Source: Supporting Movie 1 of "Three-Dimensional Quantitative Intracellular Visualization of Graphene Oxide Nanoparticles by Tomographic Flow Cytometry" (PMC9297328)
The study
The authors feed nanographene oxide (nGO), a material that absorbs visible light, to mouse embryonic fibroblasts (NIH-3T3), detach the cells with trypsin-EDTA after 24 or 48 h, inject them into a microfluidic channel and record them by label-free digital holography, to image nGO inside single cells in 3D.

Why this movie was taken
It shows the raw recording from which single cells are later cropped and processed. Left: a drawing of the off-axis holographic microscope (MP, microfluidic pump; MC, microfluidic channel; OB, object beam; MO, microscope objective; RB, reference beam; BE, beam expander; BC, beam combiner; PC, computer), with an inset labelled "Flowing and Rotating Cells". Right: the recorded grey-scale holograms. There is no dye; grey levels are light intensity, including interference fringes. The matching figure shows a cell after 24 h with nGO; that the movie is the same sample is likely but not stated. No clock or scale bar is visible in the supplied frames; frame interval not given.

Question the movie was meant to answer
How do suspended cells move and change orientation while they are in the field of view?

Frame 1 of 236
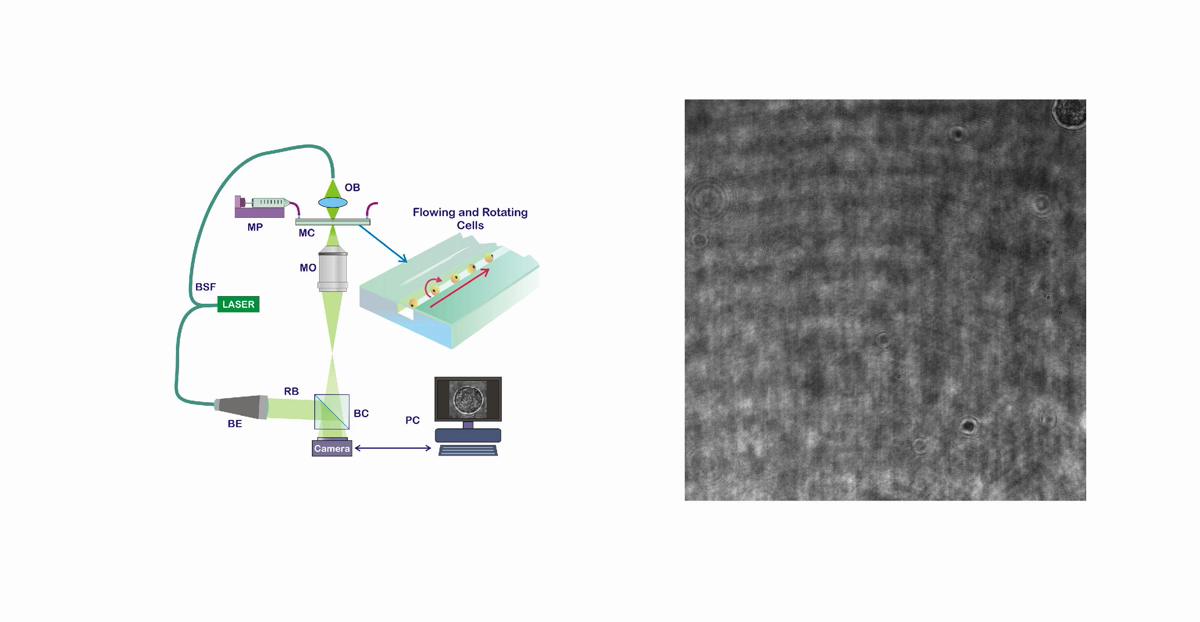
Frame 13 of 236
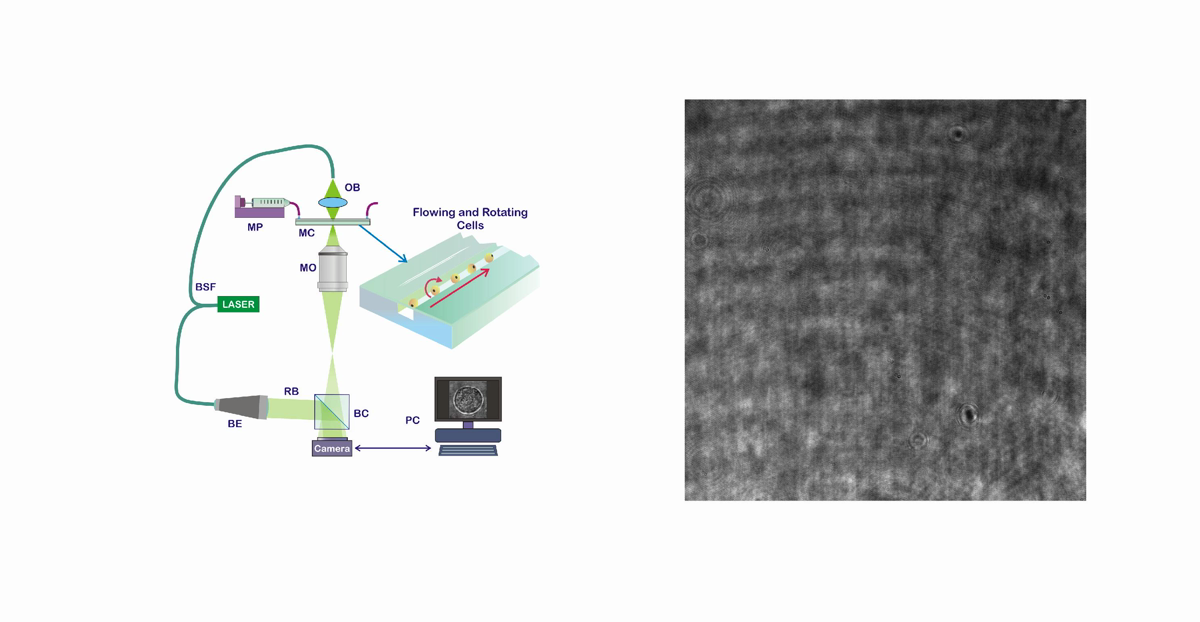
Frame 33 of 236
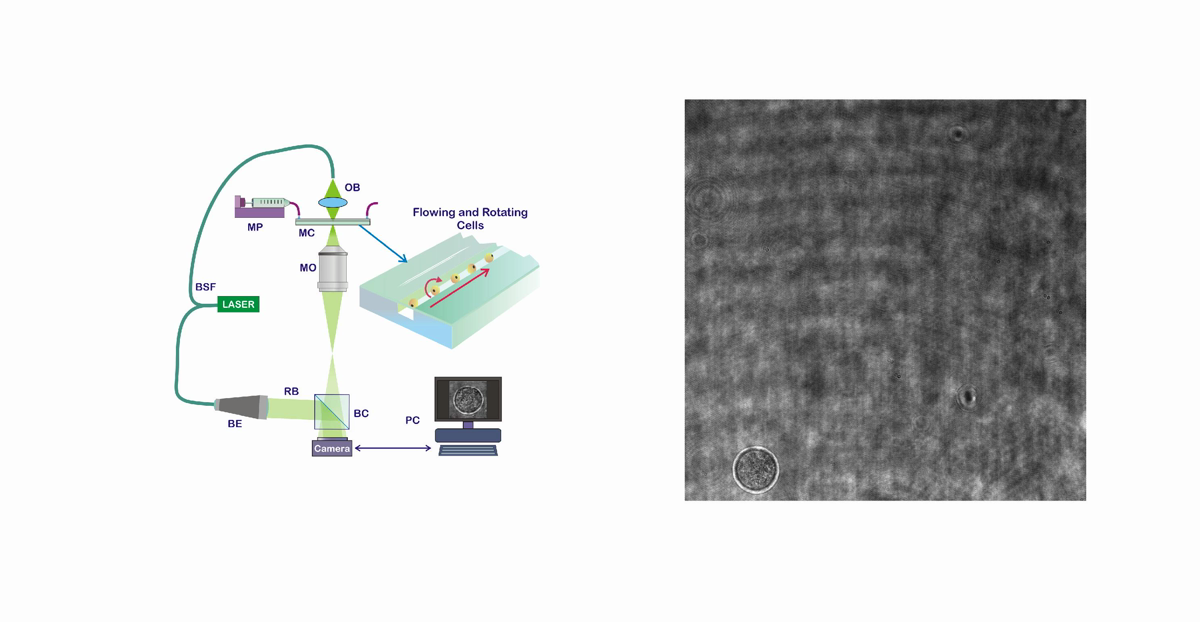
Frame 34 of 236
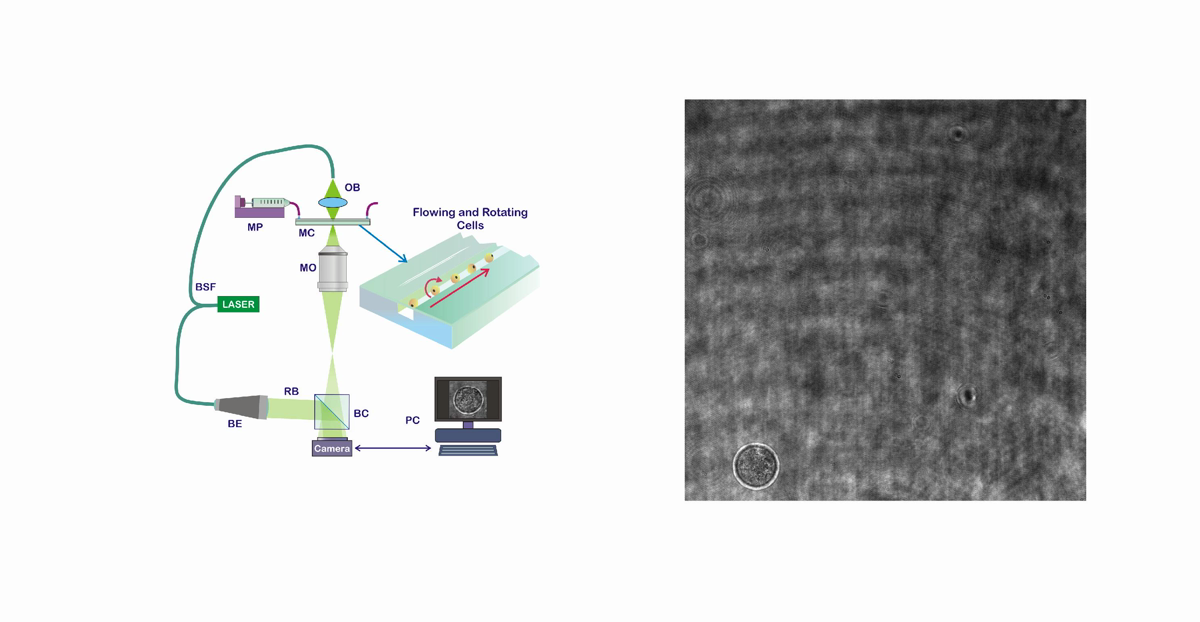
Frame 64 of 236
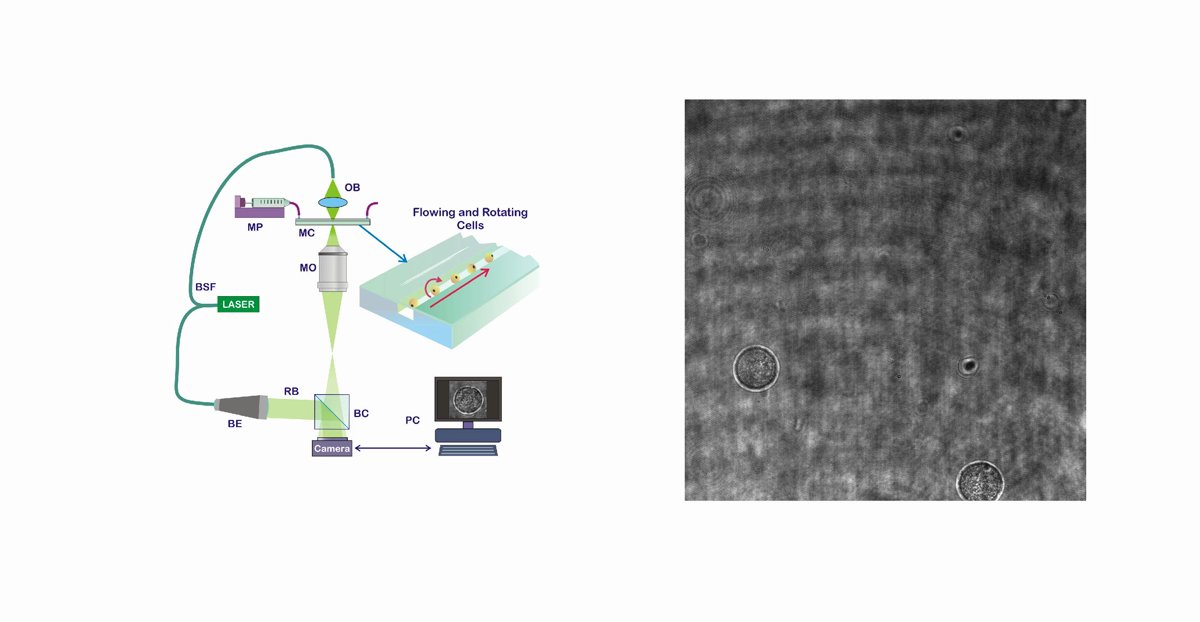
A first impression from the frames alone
The dark body appears to turn with the same period as the much larger cells. Seen: the body looks compact near frames 1, 48-61, 108-115 and 175-182, and elongated or tilted in between, so compact phases recur about every 55-70 frames. If an elongated or flattened body looks compact twice per turn, a full turn takes roughly 110-140 frames. The second, third and fourth cells regain their interior patterns after roughly 118, 108 and 103 frames. Established: freely suspended particles in simple shear rotate at a rate set mainly by shear rather than size, while speed scales with height above the wall. Inference: similar rotation with a speed of only 30-40% of the cells' would place all of them in one shear layer near a wall. Debris could then serve as a built-in shear gauge. The series is short, the cell encounter at 119-164 intrudes, and defocus could mimic shape change.

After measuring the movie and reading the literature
A dark speck tumbles once alongside rolling cells
One dark speck, about a fifth of a cell's width and moving at about a third of the cells' speed, took about as many frames for its one clear turn (about 113) as the larger cells rolling nearby (about 94-122), but its next turn was not regular and a second such speck in another movie turned more slowly than its cell.

The claim is that a small dark body turns with the same period as much larger cells. It holds for one of its two turns, and for one of the two such bodies in the paper's movies.

The evidence against comes first. A periodicity test on the outline is not significant (p=0.43). A second regular turn, which would repeat frames 63-113 after 113 frames, fails (-0.12 direct, 0.42 flipped). In si_005 another slow dark body needs over 100 frames for a half-turn while its cell needs 73. True refocusing, the first reader's own test, cannot be done because the movie carries no recoverable phase.

What is seen is nevertheless more than noise. The body, tracked through all frames, is stretched along the flow for long periods and briefly compact near frames 1, 63, 114, 185 and 236. A body turning about the axis across the flow should show its mirror image after half a turn and itself after a full one. Frames 15-45 match 72-100 after an up-down flip (0.68) better than directly (0.27), and at a lag of 113 frames the direct match beats the flipped one in 12 of 12 neighbouring, non-independent pairs. By the same method 3 of 5 cells return directly after 102-115 frames, and 4 of 5 give mirror half-turns implying 94-122. The body moves at 0.30-0.37 of the cells' speed.

The likely explanation is ordinary. In simple shear the tumbling period depends on shear rate and shape, not size (PMC8000912), while speed grows with height above the wall. Speed divided by twice the turning rate places the cells' centres about one radius from a wall, and the body lower (inference, neglecting wall drag). A shared shear layer is thus inferred, not measured. A cell touches the body from frame 119, which may be why the second turn fails, but cause is untested. In si_005 the body moves at a tenth of its cell's speed; wall contact could slow it, also untested.

The supplement states that the flow profile rotates the cells, and Figures 1-3 show rolling cells and internal nGO. None of what I opened mentions the free body. The nearest paper opened, PMC4968475, already measures speed and rotation of spheres near a wall and counts turns from periodic image changes. Only the side-by-side example remains, with one turn behind it. Debris as a shear gauge is an untested idea, and one of the two bodies here would have misled it.

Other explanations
1. Irregular or wall-hindered tumbling, the one-turn match being coincidental: about 23%. For: intervals 62, 51, 71, >=51; failed second turn; si_005 body; AR(1) p=0.43. Against: clear direct return near lag 113. The cell contact could itself explain the failed second turn; untested. 
2. Defocus or height change mimicking shape change: about 8%. For: depth of the darkest core varies from about 2 to 22 um, in step with the outline in places, an unreliable measure without phase. Against: the long axis swings and mirrors, and the outline alternates at each refocus depth tried. 
3. Rotation driven by a passing cell's flow: about 4%. The first turn-over is essentially complete by frame 114, before contact at 119, though the cell is already close. 
4. Tracking or background artefact: about 3%. The body is visible unprocessed; no near-identical consecutive frames.

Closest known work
Nearest: PMC4968475 (opened, passages): spheres near a wall, translation and rotation both measured, turns counted from periodic changes in detected area, compared with Goldman theory and CFD, and with cited cell data; both velocities linear in wall shear. Same: physics and turn-counting. Differs: inert spherical particles (10 um in the model), not an irregular particle beside larger cells. 
PMC8000912 (opened, passages): T=(lambda+1/lambda)*2pi/gamma, no size term; an elongated body lingers along the flow. 
PMC9406712 (opened, passages): holographic flow cytometry; cells rotate by shear or wall rolling, 360-degree frame found by image similarity. 
PMC4926118 (not opened, search result only): wall stress from holographic particle trajectories. 
Left as new: only the side-by-side example of one debris particle and cells in one field, n=1 turn.

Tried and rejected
First tracker failed, replaced. A ring-inclusive outline measure showed no clear alternation even for the debris (about 0.87-1.2), so its two faint-spot controls, which fluctuated more (0.54-1.59), are uninformative. AR(1) test not significant. The lag curve that skips contact favours the flipped match near 120 frames, against steady turning; confirmed as a failed second turn. Refocus depth unreliable. A small dumbbell crosses at about 7.8 px/frame for 40 tracked frames, so I did not use it as a further tumbling body. Cells serve as positive control for the similarity method: 4 of 5 in the main movie and the si_005 cell (73 frames, r 0.55) work; it is weak (0.09-0.28) for the si_003, si_004 and si_006 cells.

